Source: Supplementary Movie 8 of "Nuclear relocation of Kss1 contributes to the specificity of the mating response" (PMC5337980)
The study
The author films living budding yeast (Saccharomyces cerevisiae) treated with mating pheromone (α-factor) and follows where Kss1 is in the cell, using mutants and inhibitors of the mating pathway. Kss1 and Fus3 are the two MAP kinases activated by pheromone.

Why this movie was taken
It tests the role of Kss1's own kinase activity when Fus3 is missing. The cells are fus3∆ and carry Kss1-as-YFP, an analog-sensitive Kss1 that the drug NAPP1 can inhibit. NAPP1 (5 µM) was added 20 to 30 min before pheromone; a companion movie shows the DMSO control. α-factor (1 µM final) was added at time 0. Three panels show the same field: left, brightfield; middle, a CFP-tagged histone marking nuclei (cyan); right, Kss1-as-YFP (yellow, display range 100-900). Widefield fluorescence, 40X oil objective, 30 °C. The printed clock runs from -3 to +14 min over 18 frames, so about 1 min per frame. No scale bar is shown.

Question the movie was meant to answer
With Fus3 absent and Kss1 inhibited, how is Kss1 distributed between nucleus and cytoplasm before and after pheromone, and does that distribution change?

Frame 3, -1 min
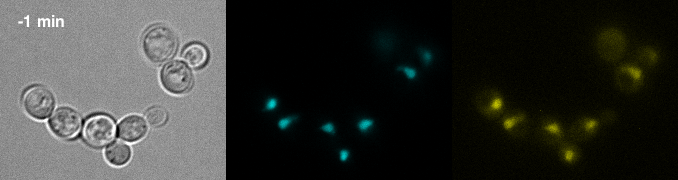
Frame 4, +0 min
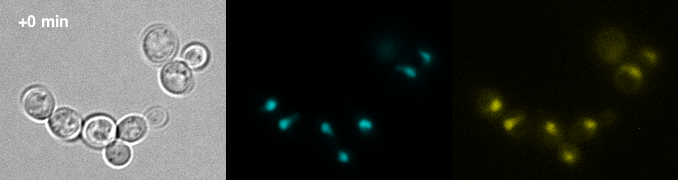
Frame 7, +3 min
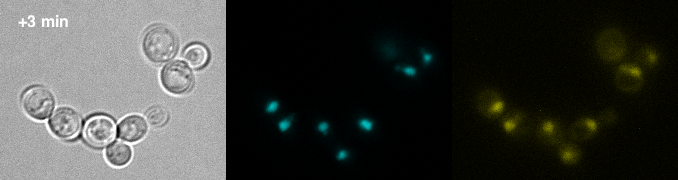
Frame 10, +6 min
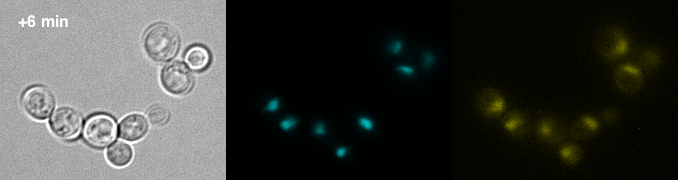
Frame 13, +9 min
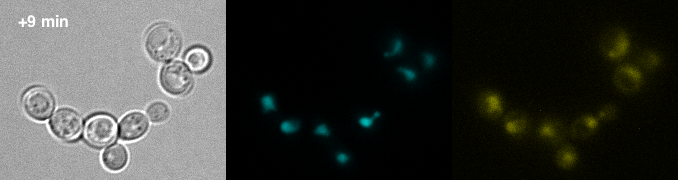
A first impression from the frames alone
Kss1 partly leaves the nucleus within minutes although Fus3 is absent and Kss1 catalysis should be blocked. Kss1-as-YFP contrast over the histone marker declines from about +2 to +6 min and then settles at a lower, still nuclear-enriched level. My earlier measurements gave about a 20% median loss relative to histone, without a fall in cytoplasmic signal, so bleaching is a poor explanation. By inference, phosphorylation of Kss1 by Ste7 may release one fraction while a second fraction needs MAP kinase activity on Ste12, Dig1/Dig2 or other partners. Incomplete inhibition and focus drift remain possible.

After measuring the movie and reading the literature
Kss1 still partly leaves nucleus despite inhibitor
In one film of yeast lacking Fus3 and given a drug against Kss1, all six measurable cells lost about a fifth of their nuclear Kss1 excess within minutes of mating pheromone; the paper's own graph shows this partial loss although its text calls the exit blocked.

In resting yeast the MAP kinase Kss1 is held in the nucleus by Ste12 and Dig1, and pheromone lets part of it out. Movie 8 asks whether this needs Kss1's own catalysis when Fus3 is missing. First, a limit: the tests that would settle the cause, a kinase-dead but phosphorylatable Kss1, an inhibitor dose series with a fast activity sensor, and inhibitor without pheromone, are absent from these movies and figures.

The partial exit is there, in 6 of 6 focused cells of the single movie. Nuclear YFP excess, normalised to histone CFP, is flat to +1 min, falls to 0.83 at +3 and 0.75 at +6, then stays at 0.73-0.80; per-cell losses are 15-25%. Cytoplasm stays at 0.99 and field YFP drops about 5%, so bleaching is not the cause. Focus is a real hazard: CFP drops 22%, inflating raw ratios. Correction leaves 0.77; disk integration 0.80-0.81. Few frames were strictly focus-matched, and one cell climbed back to about 0.95 before ending at 0.88.

Controls behave: ste5-delta 1.05 (n=4), DMSO 0.65 (n=3), fus3-delta with normal Kss1 0.69 (n=6), non-phosphorylatable Kss1 with inhibited Fus3 0.87 (n=9). With disks, Movie 8 differs from DMSO (p=0.024), ste5-delta (p=0.010) and Movie 6 (p=0.026), uncorrected, but not from Movie 4 (p=0.093). Raw ratios do not separate it from DMSO. Each movie is one field.

The paper already plots this. Its text says inhibition 'blocks' export, but the Fig 2f curve of 591 cells falls from about 3.5 to 3.0, against 3.17 to 2.35 in DMSO (by eye). About 60% of the absolute fall survives the drug, so 'blocks' is too strong.

The cause is untested. Release by Ste7 phosphorylation without catalysis fits the near absence of a fall in Kss1-AeF fus3-delta (Fig 2c) and the lost pFIG1 induction under NAPP1. A 1998 title, seen only in a reference list, points the same way. But Kss1-AeF lacks activity as well as phosphorylation. And NAPP1 leaves a small fall in Kss1-AeF Fus3-as (Fig 2d, Movie 6), where Kss1 phosphorylation cannot act. That slightly favours incomplete inhibition (45% against 35%), although there the leak would be Fus3's. In Fig 2g, late NAPP1 restores 3.1, near that strain's own start, which speaks against the phosphorylation idea, but below the pretreated baseline of Fig 2f, so it does not decide.

The observation is sound, already plotted, and its mechanism open; interest is modest.

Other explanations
Given the loss is real: (1) Ste7 phosphorylation of Kss1 releases a fraction without Kss1 catalysis (about 35%). For: no fall in ste5-delta; nearly none in Kss1-AeF fus3-delta (Fig 2c); FIG1 output abolished by the drug. Against: small fall in Fig 2d/Movie 6 without Kss1 phosphorylation; AeF also removes Kss1 activity, so Fig 2c cannot separate the two. Fig 2g: NAPP1 added after pheromone restores N/C from about 2.2 to 3.1, close to that strain's untreated start of 3.15, which taken alone speaks against a phosphorylation-only fraction; but it is below the NAPP1-pretreated baseline of about 3.5 in Fig 2f, so it does not decide (cross-strain inference). (2) Other pheromone-driven change, e.g. Ste5 or cytoplasmic partners competing for Kss1, or another kinase on Ste12/Dig1 (about 15%): untested. (3) Slow NAPP1 effect or other (about 5%): pre-pheromone trace is flat after 20-30 min pretreatment, but no NAPP1-only localisation time course is shown.
Against the loss being real: (4) focus drift or bleaching alone (under 5%): they explain part of the raw fall (CFP 0.78), but normalisation, disks and focus correction keep a loss of about 20%, and ste5-delta with CFP 0.86 gives 1.05.

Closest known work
Nearest opened: PMC5337980 (the source), same strain, drug, timing and curve in Fig 2f. What is left as new is only the remark that the plotted residual fall contradicts 'blocks', and the open question of its cause. PMC2219999 (opened, passages): Fus3 localisation depends on its phosphorylation and on Dig1/Dig2; similar tether logic, different MAPK, opposite direction. Its reference list cites Bardwell et al. 1998, 'Repression of yeast Ste12 transcription factor by direct binding of unphosphorylated Kss1 MAPK and its regulation by the Ste7 MEK', the nearest precedent for the mechanism. NOT opened (not in the collection, ids tried from memory); only the title is verified, its content is recalled. PMC1803019 (opened, passages): Ste7 is mainly unphosphorylated in kinase-dead kss1, a possible feedback; no localisation. PMC12187013 (opened): only general release of Dig1/2. Eight searches gave no other paper on Kss1 exit under catalytic inhibition.

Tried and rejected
Raw N/C and raw nuclear YFP as effect size: rejected, histone CFP fell 22%; with them the difference from DMSO is not significant. Bleaching alone: rejected. Focus alone: rejected by elasticity correction and disks, though focus-matched frames were too few for an independent test. Fig 2g as proof against the phosphorylation model: rejected as undecided, because the comparison baseline is from another strain. Movie 9 as a repeat: rejected, NAPP1 is added only before frame 14. Opening the 1998 papers: failed.

